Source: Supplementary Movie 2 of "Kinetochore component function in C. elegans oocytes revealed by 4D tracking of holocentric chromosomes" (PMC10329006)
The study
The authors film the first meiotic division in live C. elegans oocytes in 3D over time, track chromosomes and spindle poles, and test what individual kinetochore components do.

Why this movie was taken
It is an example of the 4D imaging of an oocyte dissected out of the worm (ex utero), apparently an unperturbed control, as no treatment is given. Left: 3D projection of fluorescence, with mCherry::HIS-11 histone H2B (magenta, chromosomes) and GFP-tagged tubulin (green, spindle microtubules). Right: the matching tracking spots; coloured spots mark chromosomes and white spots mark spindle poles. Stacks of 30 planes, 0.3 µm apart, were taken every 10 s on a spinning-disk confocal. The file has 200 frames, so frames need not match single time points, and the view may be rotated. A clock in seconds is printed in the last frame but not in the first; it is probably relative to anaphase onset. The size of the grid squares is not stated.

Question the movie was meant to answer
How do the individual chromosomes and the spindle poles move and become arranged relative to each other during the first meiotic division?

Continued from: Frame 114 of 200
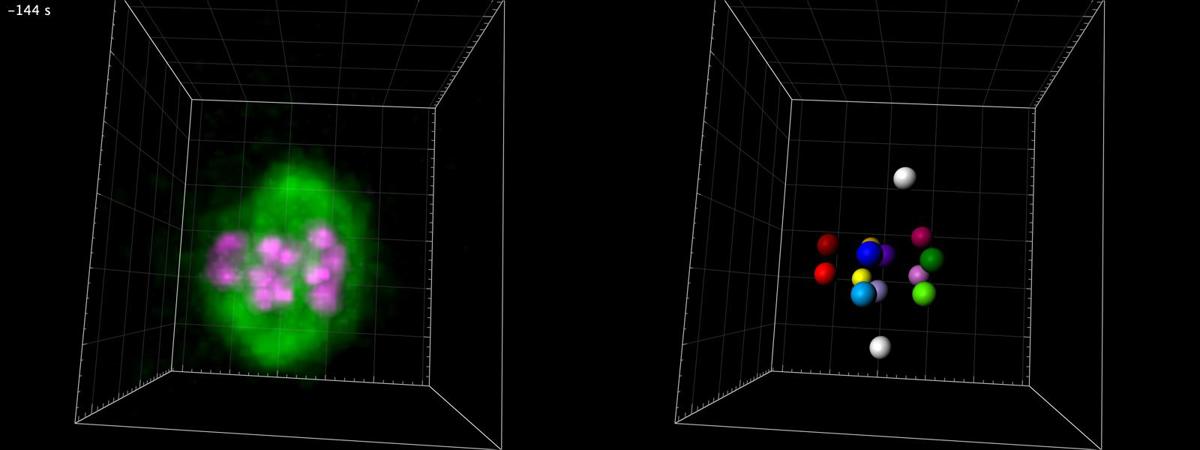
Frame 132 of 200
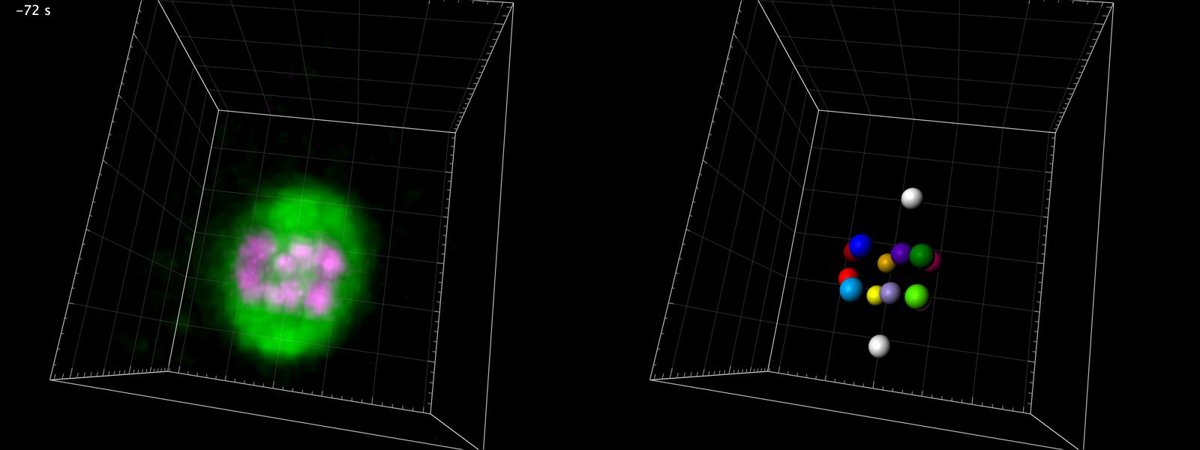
The spindle now visibly shortens while its homologs stay joined, a sign that the oocyte is moving from metaphase toward anaphase. Pole separation holds steady until about −96 s, a little below its earlier metaphase length, then falls about 15% by −72 s, and the tubulin outline becomes shorter and rounder with it. Homolog gaps do not shrink, so the best-placed pairs now span a little over a quarter of the pole distance. Tilt alone would shorten both, so the poles are probably coming closer. The tubulin signal becomes denser as the outline contracts, so microtubules are being packed together rather than lost.

In other worm oocytes, shortening follows APC/C activation and precedes homolog separation, with dynein focusing the poles, but neither is labelled here.

Before shortening, the spindle rocks once more, and it also rolls about its long axis: a near bivalent swings in front of the outlying one far more than the box turns. The outlying bivalent ends close to the spindle midpoint, now supporting congression, though its gap remains shortest. Its ring is lost in overlap.

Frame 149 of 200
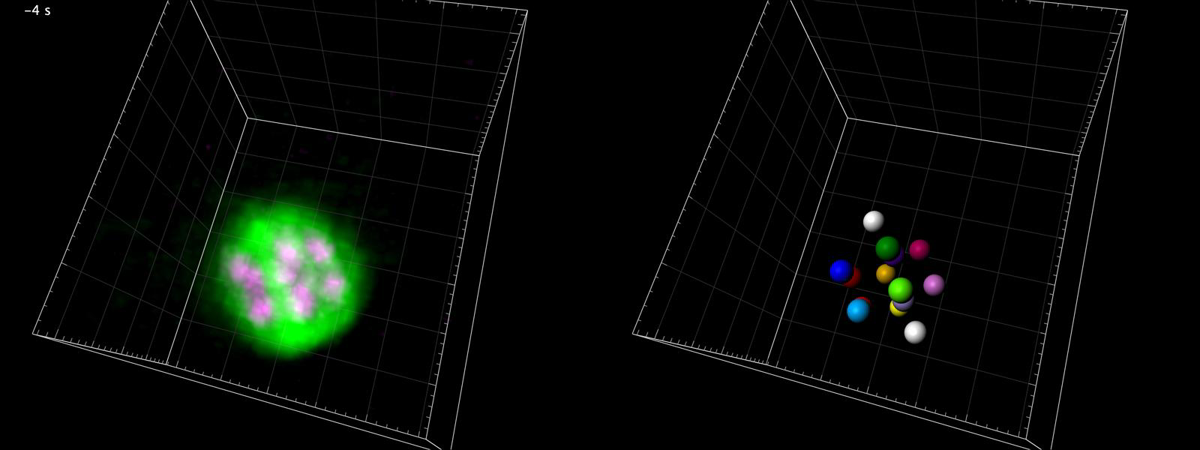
The oocyte's spindle turns and shortens together while its homologs stay paired, the last visible step before they should separate. Shortening pauses, with the pole distance little changed until about −36 s, then falls by another fifth by −4 s. Homolog gaps stay about constant, so the best-placed pairs now span over a third of that distance. Tilt would shrink both, so the poles really are approaching the chromosomes, and the tubulin outline becomes nearly round. Tubulin also brightens, by about a fifth overall and a third around the midzone, while histone does not; electron tomography likewise finds nearly twice as many microtubules by early anaphase (PMC8225387).

The pole axis swings over 30°, mostly after −36 s and against the view's small turn. Unlike the earlier rocking, this is sustained. In other worm oocytes, APC/C-triggered, dynein-dependent rotation turns the spindle perpendicular to the cortex, placing one pole for polar body extrusion. That is probably the process here, though no cortex is visible.

At −28 s the homologs form two level tiers. The outlying bivalent is centred between the poles, strengthening the case for congression, but keeps the shortest gap.

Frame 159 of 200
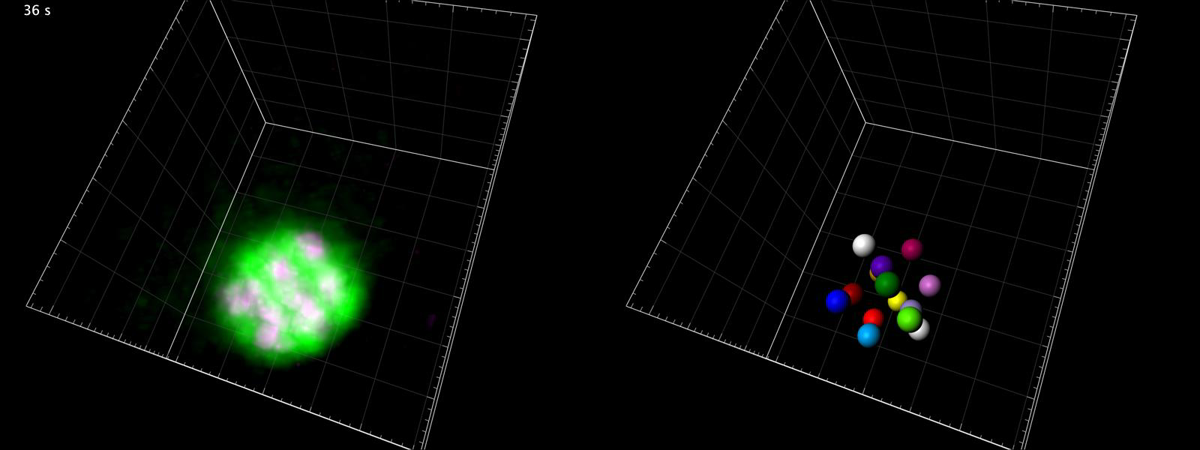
The oocyte's clock passes zero, the presumed start of anaphase, but its homologs do not yet clearly part; the poles draw closer to them instead. Pole separation holds until about 16 s, then falls roughly 15% by 36 s, while most homolog gaps change by about a tenth or less. Homologs therefore span about 40% of the pole distance, and the widest pair nearly half.

Tubulin reaches its densest state, saturating parts of the display: the midzone is about twice as bright as in metaphase, and the poles no longer stand out from it. Microtubule numbers are known to more than double in the spindle centre by early anaphase but hardly rise at the poles (PMC8225387), which fits this shift. Chromosomes now lie near the edge of an almost round spindle, with microtubules filling the lanes between them.

The pole axis swings another 12° or so, mostly in a jump just after zero, and nearer bivalents drop toward one pole relative to those behind. This fits a tilt in depth, which could hide slight early separation and exaggerate the shortening. Separase is known to cleave the cohesin holding homologs together; that may have begun, but it is not visible.

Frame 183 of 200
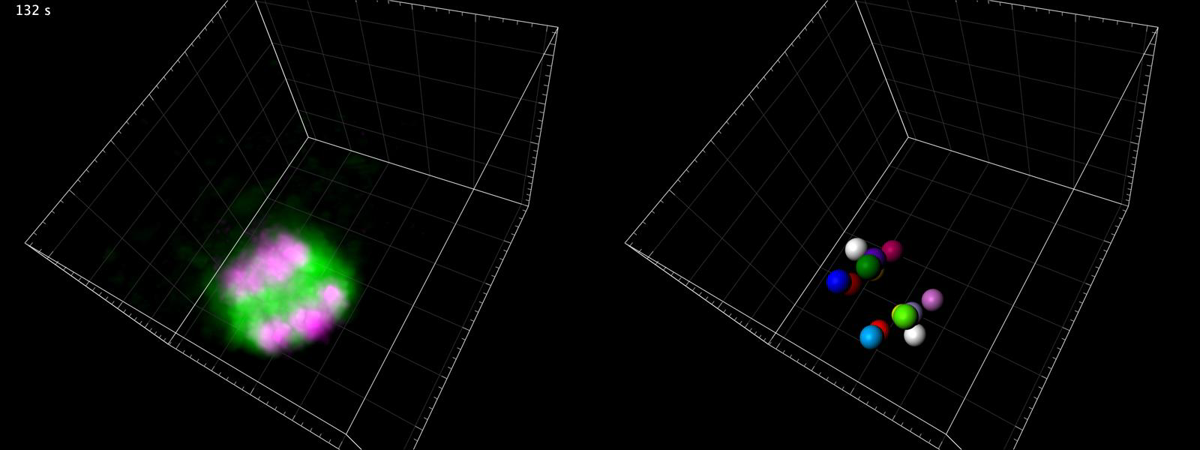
The oocyte is now clearly in anaphase I: its homologs have parted into two sets heading toward opposite poles. Gaps change little until about 52 s, then widen stepwise to 116 s, ending about a third above their 36 s value, while apparent pole separation falls by nearly a quarter. Tilt cannot both lengthen one and shorten the other, so homologs really separate as the poles probably close in. The once-outlying bivalent widens most in proportion and loses its distinctly short gap, so it is released along with the others.

By 132 s the sets form two compact bands, gaps are about half as large again as at 36 s, and the poles reappear near their starting distance after one was hidden behind chromosomes. The spindle also reorients in this step, showing the bands more edge-on and exaggerating the jump. A start of elongation is possible, but pole placement is uncertain here.

Tubulin now falls, by about a third overall, and is lost mainly outside the chromosomes while the midzone stays bright. In other worm oocytes, central-spindle microtubules, which need the CLASP protein CLS-2, push homologs apart while the poles act as brakes (PMC5684144); that is probably happening here. No homolog visibly lags.

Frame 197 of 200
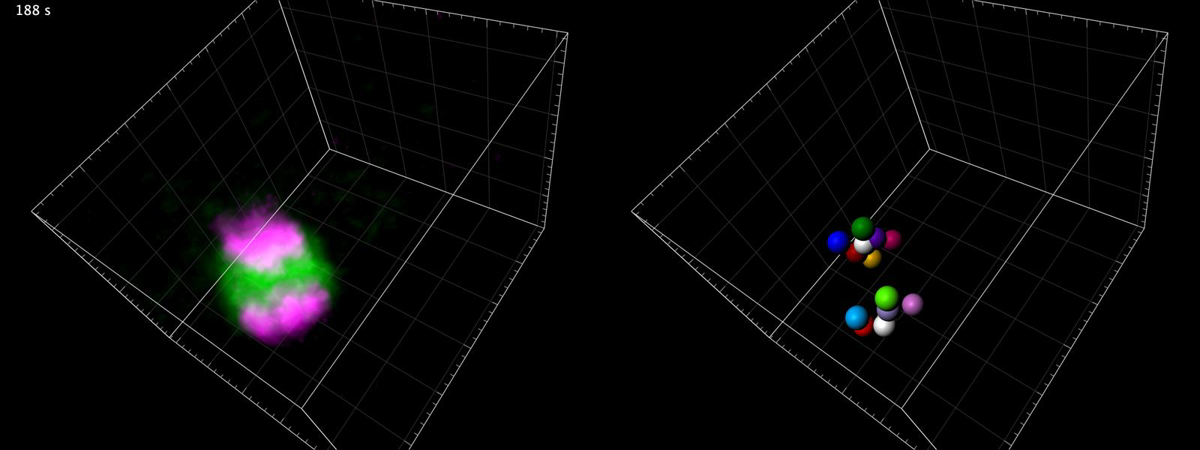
The oocyte carries its separated homologs out to the spindle poles, so the two sets now meet the poles instead of lying inside them. Homolog gaps widen by roughly 10–20%, mostly by 160 s, while the tracked pole distance falls about 20%, chiefly in steps near 148 and 176 s. Homologs therefore go from spanning about 60% of that distance to nearly 90%, and both pole spots sit among the chromosomes. Tilt would shorten both measures, so it cannot explain this.

The last note's suggested elongation is not borne out by the pole spots, although poles are hard to place once polar tubulin has gone. Tubulin continues to disappear, losing about another third of its total, yet the midzone stays nearly as bright. What remains lies almost entirely between the histone bands, in a narrower column. This fits a central spindle probably pushing outward on the chromosomes' inner faces, as known in worm oocytes, but pulling cannot be excluded.

The axis swings back by about 15–20° in this view, but the reference box turns the same way by nearly half as much, so the real reorientation is only about 10°. Both bands stay compact, with no lagging homolog visible.

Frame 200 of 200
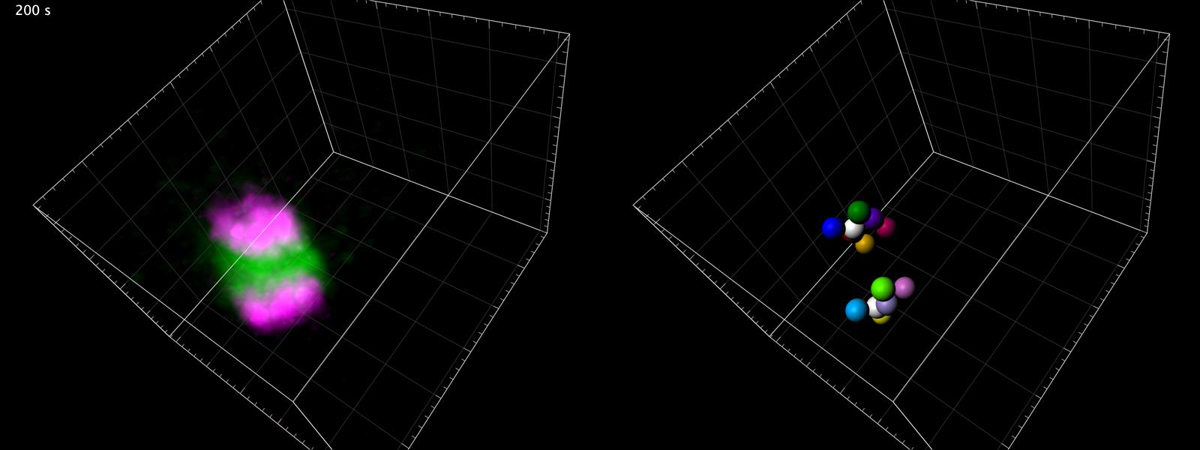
The oocyte ends the movie in late anaphase I, with its two homolog sets still moving apart on either side of a microtubule-filled midzone. The homologs hold still until 196 s, then move in one step by 200 s, because a single stack is repeated until the next one replaces it. Most gaps grow by roughly 10–20%, one narrows slightly, and the tracked pole distance hardly changes. This uneven change suggests a small tilt on top of modest separation. Homologs now span about as much as the poles, whose spots lie within the chromosome sets.

Tubulin remains concentrated between the histone bands, and that midzone looks slightly longer and narrower. This fits continued outward pushing by a central spindle, but pole tracking without polar tubulin is a weak test of any pull from outside.

All the visible pairs have split between opposite sets, with no evident laggard, including the bivalent that began off-centre. One set is normally discarded in the first polar body, but the movie stops before extrusion.

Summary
The oocyte separates six bivalents on a spindle known from earlier work to form without centrosomes. Before the clock runs, a rotating view of one held moment shows five bivalents around one, with paired homologs stacked along the pole axis and tubulin between them. From −196 to about −96 s the spindle rocks, but homologs stay joined about one fifth to a quarter of the pole distance apart. An off-centre bivalent approaches the midpoint.

The spindle then shortens in steps (−96 to −72 s, −36 to −4 s and 16 to 36 s) to about half its tracked length, becoming nearly round. It turns mostly after −36 s, while homolog gaps hardly change. Tubulin grows denser as it contracts, about doubling in the midzone by 36 s, in line with the rise in microtubule number seen by electron tomography (PMC8225387). APC/C and dynein probably drive shortening and rotation, as in other worm oocytes, but neither is labelled.

Gaps widen clearly only after about 52 s, and by 132 s two compact sets have formed. Total tubulin then falls by more than half, mainly at the poles, and what remains lies between the sets, probably as a central spindle pushing them apart (PMC5684144). By 200 s the gaps have roughly doubled from metaphase and the tracked poles lie within the chromosome sets. The movie ends before polar body extrusion.

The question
The movie answers the descriptive question fairly clearly for this one oocyte. Bivalents form an uneven five-around-one plate (frame 64), co-oriented between distant poles (frame 103). The poles then approach nearly stationary homologs as the spindle shortens and turns (frames 114–159; compare frames 103 and 149). Homologs next move apart while the poles keep closing in (frames 163–183), and finally reach the tracked poles (frames 194–200).

It only partly answers finer points. The changing view limits exact distances and angles, and poles become hard to place once polar tubulin thins. New positions appear only every 12–16 s on the printed clock, slower than the stated 10 s, so fast movements are missed and absolute rates are uncertain. It does not show which forces or kinetochore components are responsible.

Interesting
First, one bivalent starts off-centre, centres before anaphase, yet keeps a short homolog gap until the homologs separate, when it catches up. It may experience lower tension or differ in crossover position or chromosome identity. The short gap is fairly secure in the held view, where it can be followed from many angles (about 14% of the pole distance against 18–22% for the others); the congression is moderately so, the cause a guess. Tagging individual chromosomes and comparing gaps across many oocytes would test this.

Second, the spindle rocks and rolls before turning steadily. Weak cortical attachment could give way to dynein-driven rotation, or cytoplasmic flow or dissection could cause the rocking. Confidence is moderate for the motion, low for the cause. Imaging a cortical marker with and without dynein depletion, ex utero and in utero, would help.

Third, tracked poles keep approaching while homologs separate, and homologs separate clearly only about a minute after clock zero, just as tubulin passes its peak. Early anaphase may combine both movements, or pole tracking may follow vanishing tubulin. Confidence is moderate. A pole marker such as ASPM-1, plus a cohesin marker, could check both; midzone ablation would test pushing.

